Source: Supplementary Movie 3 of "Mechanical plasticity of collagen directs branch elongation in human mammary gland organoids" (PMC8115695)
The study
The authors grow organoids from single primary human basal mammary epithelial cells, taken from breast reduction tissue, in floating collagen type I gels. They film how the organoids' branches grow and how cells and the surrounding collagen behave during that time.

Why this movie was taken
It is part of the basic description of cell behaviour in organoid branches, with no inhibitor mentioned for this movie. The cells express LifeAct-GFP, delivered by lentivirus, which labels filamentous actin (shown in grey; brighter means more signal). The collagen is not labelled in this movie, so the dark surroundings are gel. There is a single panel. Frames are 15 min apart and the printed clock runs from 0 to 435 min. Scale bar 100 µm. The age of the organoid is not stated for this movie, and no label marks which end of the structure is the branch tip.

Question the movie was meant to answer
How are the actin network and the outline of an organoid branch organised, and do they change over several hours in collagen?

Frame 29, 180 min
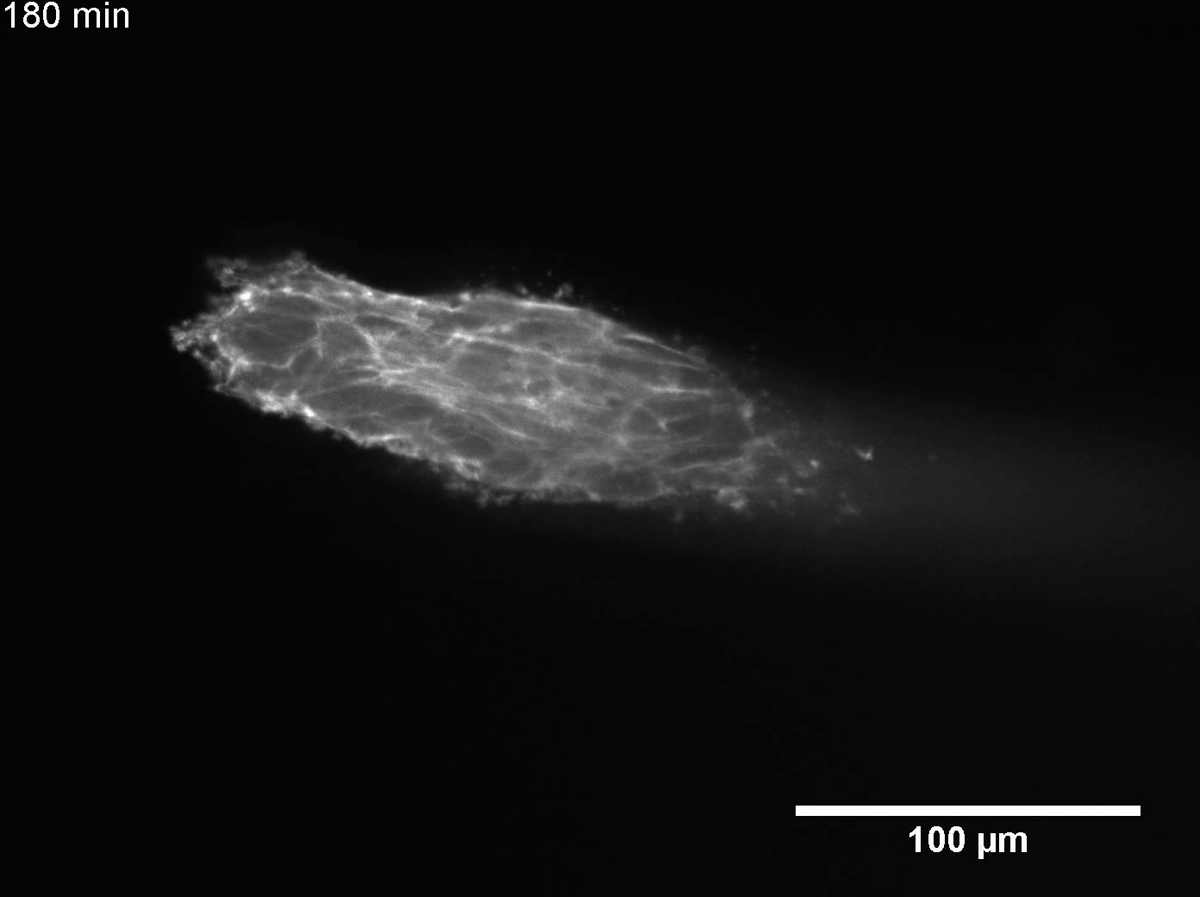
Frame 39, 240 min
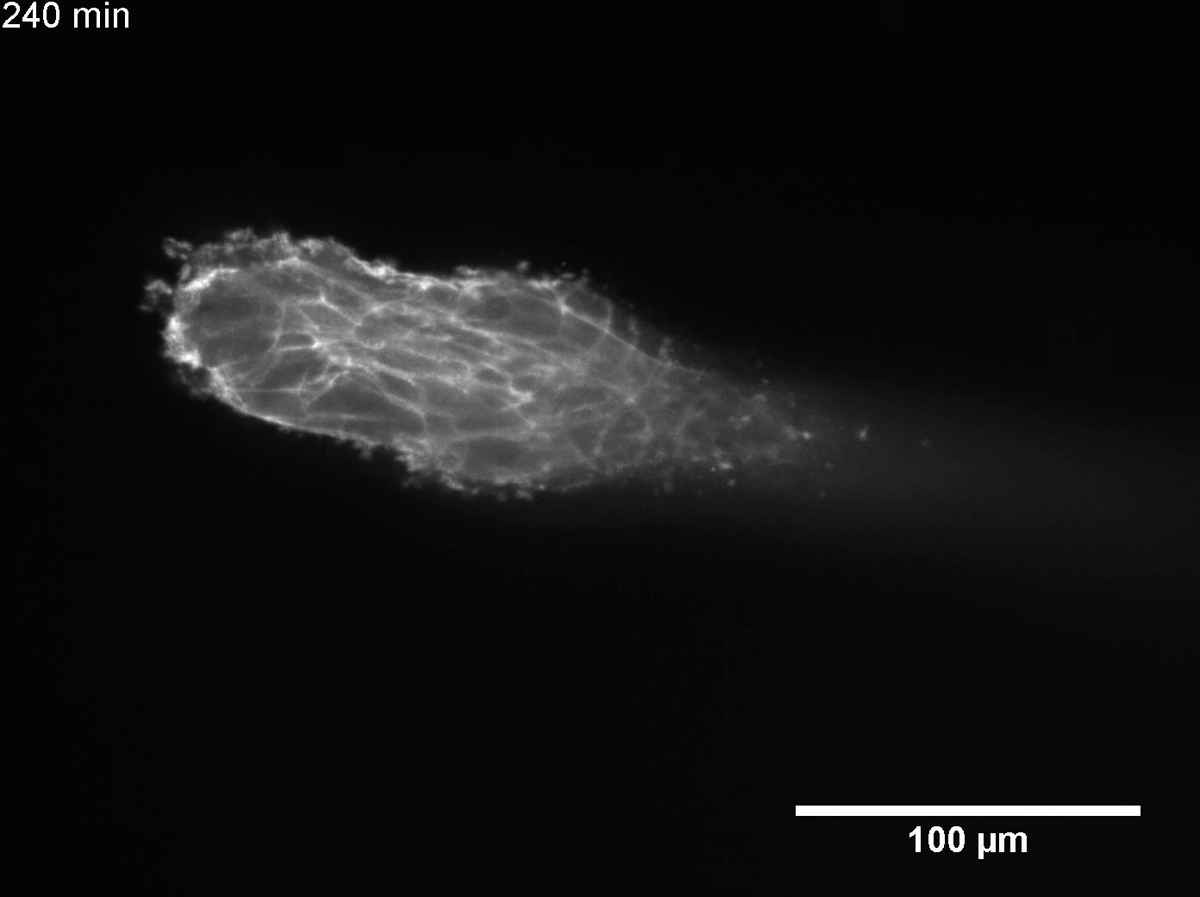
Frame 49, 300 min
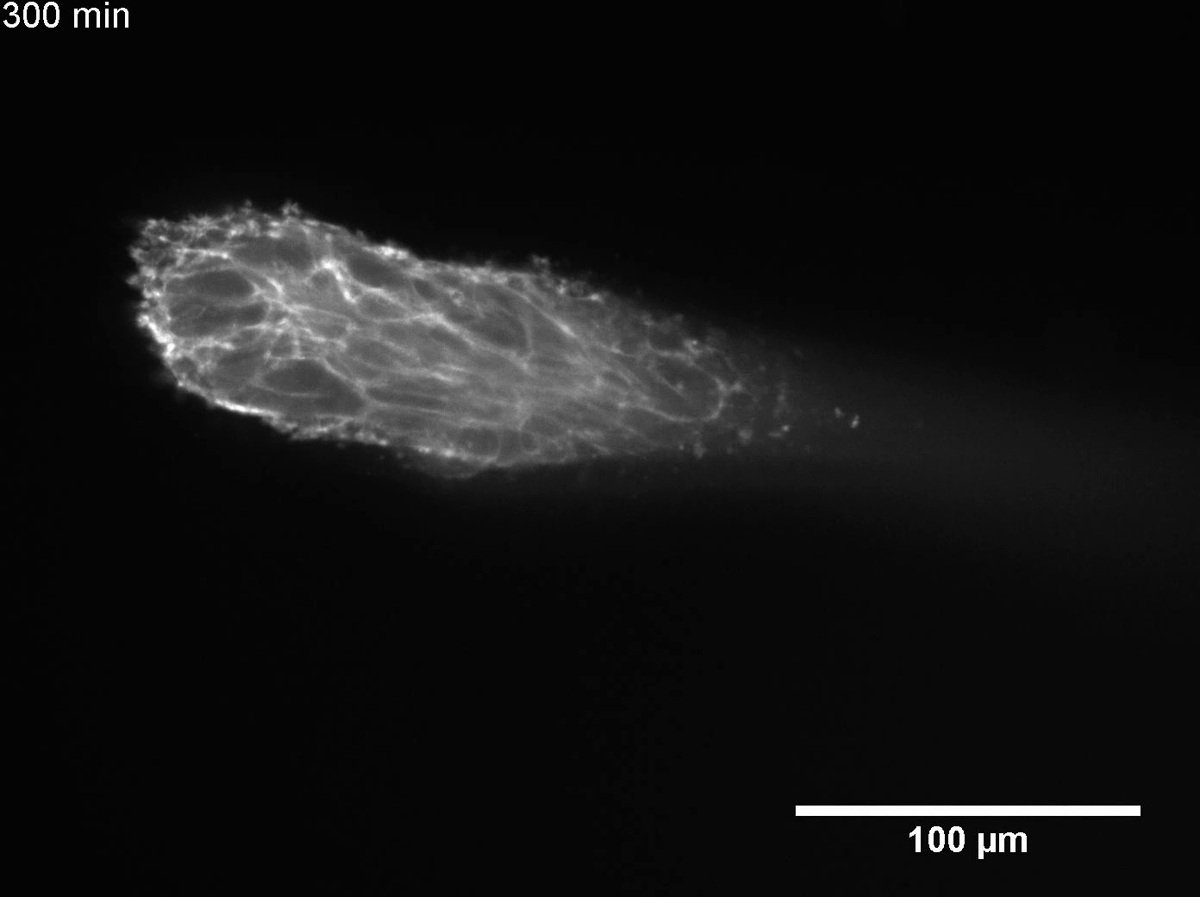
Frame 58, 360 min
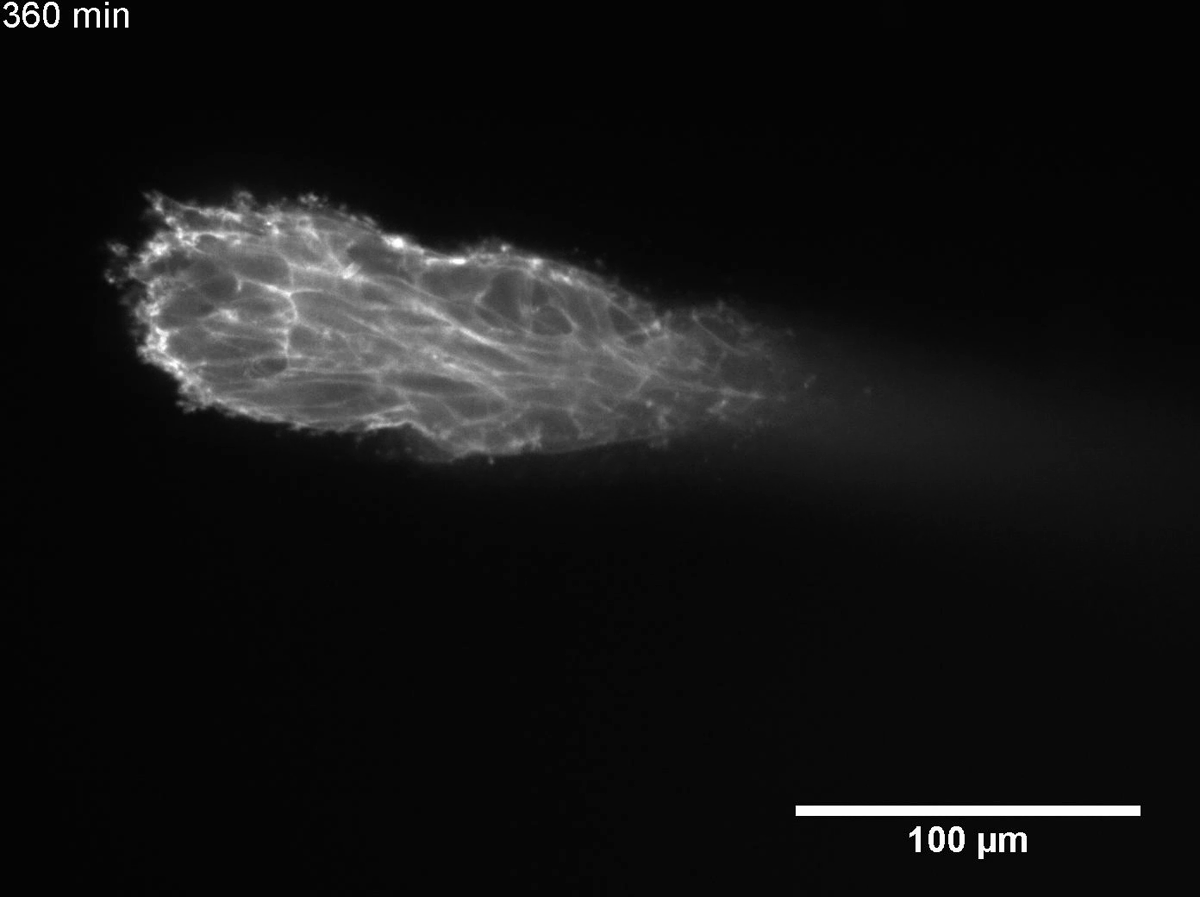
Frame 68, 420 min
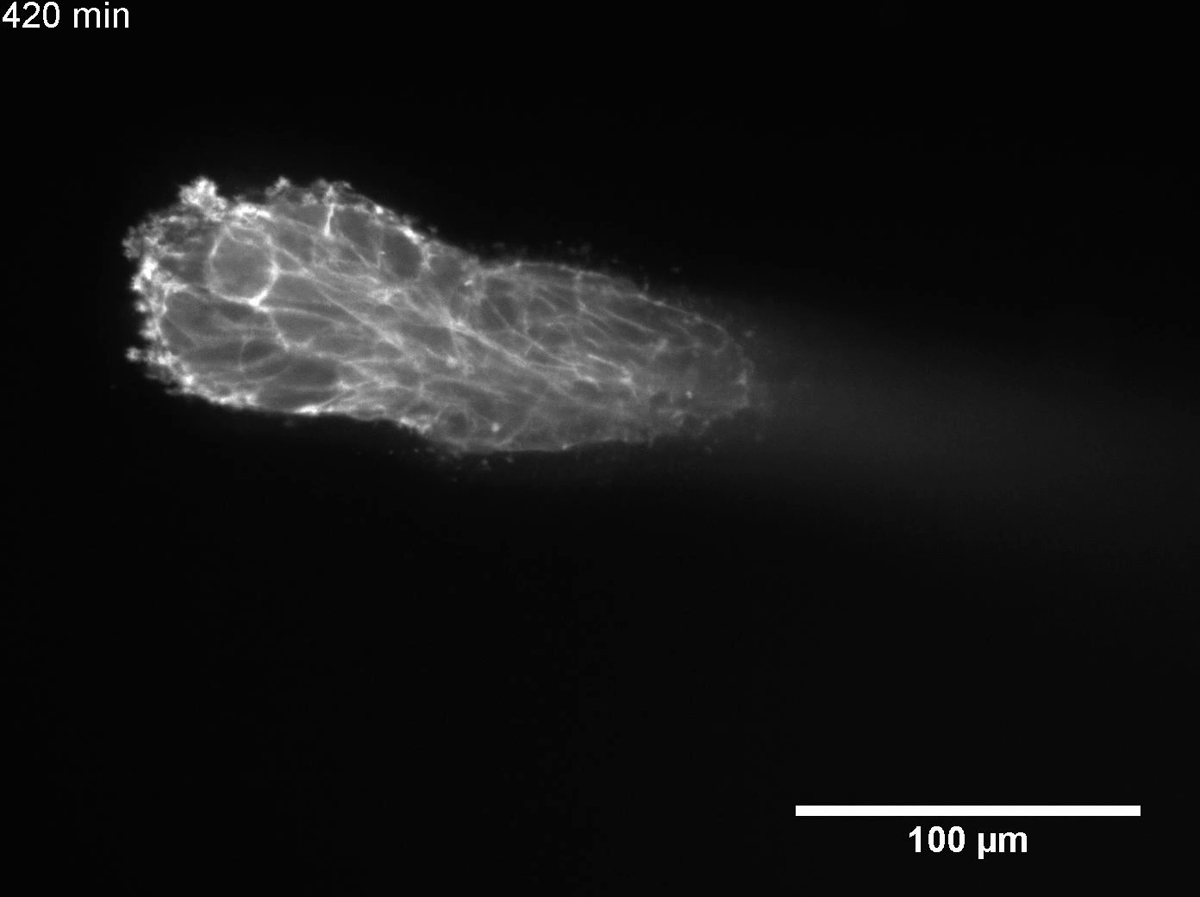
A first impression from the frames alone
The branch reverses its taper: tissue flows into the tip, which swells and then stalls. Seen: the narrow end at 0 min is the widest part by 240-435 min (head about 48 to 57 µm at 180-240 min, roughly 65-70 µm at the end). Between 180 and 240 min the body's actin mesh moves about 14-16 µm tipward while the front gains only 7-10 µm. Mesh flow stops near 315 min, yet rear tissue keeps closing up. Known from related human mammary organoid branches (PMC10903482): cells can jam behind a slowly invading tip and later reverse. Inference: this is an accumulation-and-jam phase in which collagen opening or tip grip is limiting. The 1-2 µm backward slip after 315 min could be the start of a reversal, but it is near measurement error.

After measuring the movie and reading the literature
One growing branch tip swells, then stops advancing
In one filmed branch of a human breast-cell organoid, cells in the body move forward faster than cells inside the narrow tip, the tip more than doubles in width, and flow and advance then nearly stop; a 2022 paper on the same kind of organoid already reports this kind of tip crowding.

First, what is not tested. The movie labels neither nuclei nor collagen and gives one view of a tilted branch, so cell density, collagen opening and tip grip remain inference. It is one branch.

What is seen is a real change of shape. The branch starts as a spindle with a thin forked tip and ends with a broad head: tip-to-body width ratio rises from 0.57 to 1.17, and tip width from 29 to 67 µm. The change is gradual from about 60 min. The tip becomes the wider part only at about 360-390 min, later than the first reader wrote.

Tissue converges on the tip. Actin mesh in the body moved tipward faster than mesh inside the tip zone in 17 of 19 testable intervals up to 315 min. The stronger claim, that the body outruns the front edge, holds for 180-240 min (16.5 against 10 µm) but not in general (13 of 21 intervals, p=0.73). Widening does not follow convergence interval by interval (rho 0.05), and in-plane influx explains 56% of the area gained. Tilt, cells from other depths, or division may supply the rest; rounded cells, probably dividing, appear in the head at 345 and 405-420 min. After about 315 min front and body mesh nearly stop. No reversal is shown, and the in-focus rear edge stops too, contrary to the first reader.

Simple artefacts do not account for the whole change. A rear speck stays fixed along the axis while mesh streams past, and the space later filled by the head is at background at the start. A focus contribution remains possible.

It did not repeat in the only other branch that could be measured: in Movie 1 the tip narrows relative to the body as the branch elongates. Four other movies opened were not measurable or not measured.

The best account, about 60% likely, is stalk tissue crowding behind a slower tip. The nearest paper, PMC10903482, reports this in the same organoids, with local jams and a rise of relative tip thickness at ten turnarounds in five branches. The source paper uses this movie for tip protrusions; Fig. 2a shows about one hour of what looks like this branch. Its Fig. S2 reports leaders stopping while followers move outward, and Fig. S4 thickening when matrix digestion is blocked. What is left as new is only the size and length of the swelling in one branch, so interest is low.

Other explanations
1) Tilt or focus change of an oblique branch supplies much of the apparent widening. For: rear lies out of focus, shared upward drift 4-5 µm/h, 44% of area gain unexplained by in-plane influx. Against: later head region at background at 0 min, head sharpness nearly constant, speck fixed along the axis. About 15% as main cause.
2) Start of end-bud formation or of bifurcation, a programmed tip enlargement. For: tip rounds up and stalls with no reversal; source says branches stop and round up from about day 10; bud rounding and flattening precede bifurcation in mouse organoids (PMC10112963). Against: organoid age unknown, film too short, no lasting cleft. About 20%; can coexist with inflow.
3) Local proliferation. For: rounded, probably mitotic cells in the head at 345 and 405-420 min. Against: a few divisions alone should not double the width in 7 h (inference). About 5%.

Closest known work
PMC10903482 (opened), nearest: same organoids. Stalk cells exceed tip speed, jam locally at the tip and stop; tip/branch thickness ratio rises at reversal (Fig. 4a,b,e; ten turnarounds, five branches, p=0.00691). Same: inflow, tip thickening, arrest. Different: here actin mesh rather than nuclei, no reversal seen, tip width more than doubles over 7 h (mean interval between reversals there 108 min). Left as new: only the size and duration in one branch.
PMC8115695 (source, opened): in/out collective phases, leaders stopping while followers move outward, thickening under MMP block.
PMC10112963 (opened by keyword): mouse bud rounding, flattening and slowing before bifurcation; no inflow-and-stall in the passages read.
PMC7612858 (alveologenesis, same organoids): not in the open collection, unread.

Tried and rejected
Body mesh faster than the front edge as a general claim: 13 of 21 intervals, p=0.73; dropped in favour of body versus tip zone. 
Step-by-step link of widening to convergence: rho 0.05. 
Stationary collagen collar at the waist: the waist stays near x=390-433 px from 120 to 360 min, but after 180 min mesh under that edge is itself nearly still (0.1 and 2.6 µm per window) and the waist is one-sided. 
Start of a reversal: within error. 
Repeat in Movie 1: absent, opposite trend.

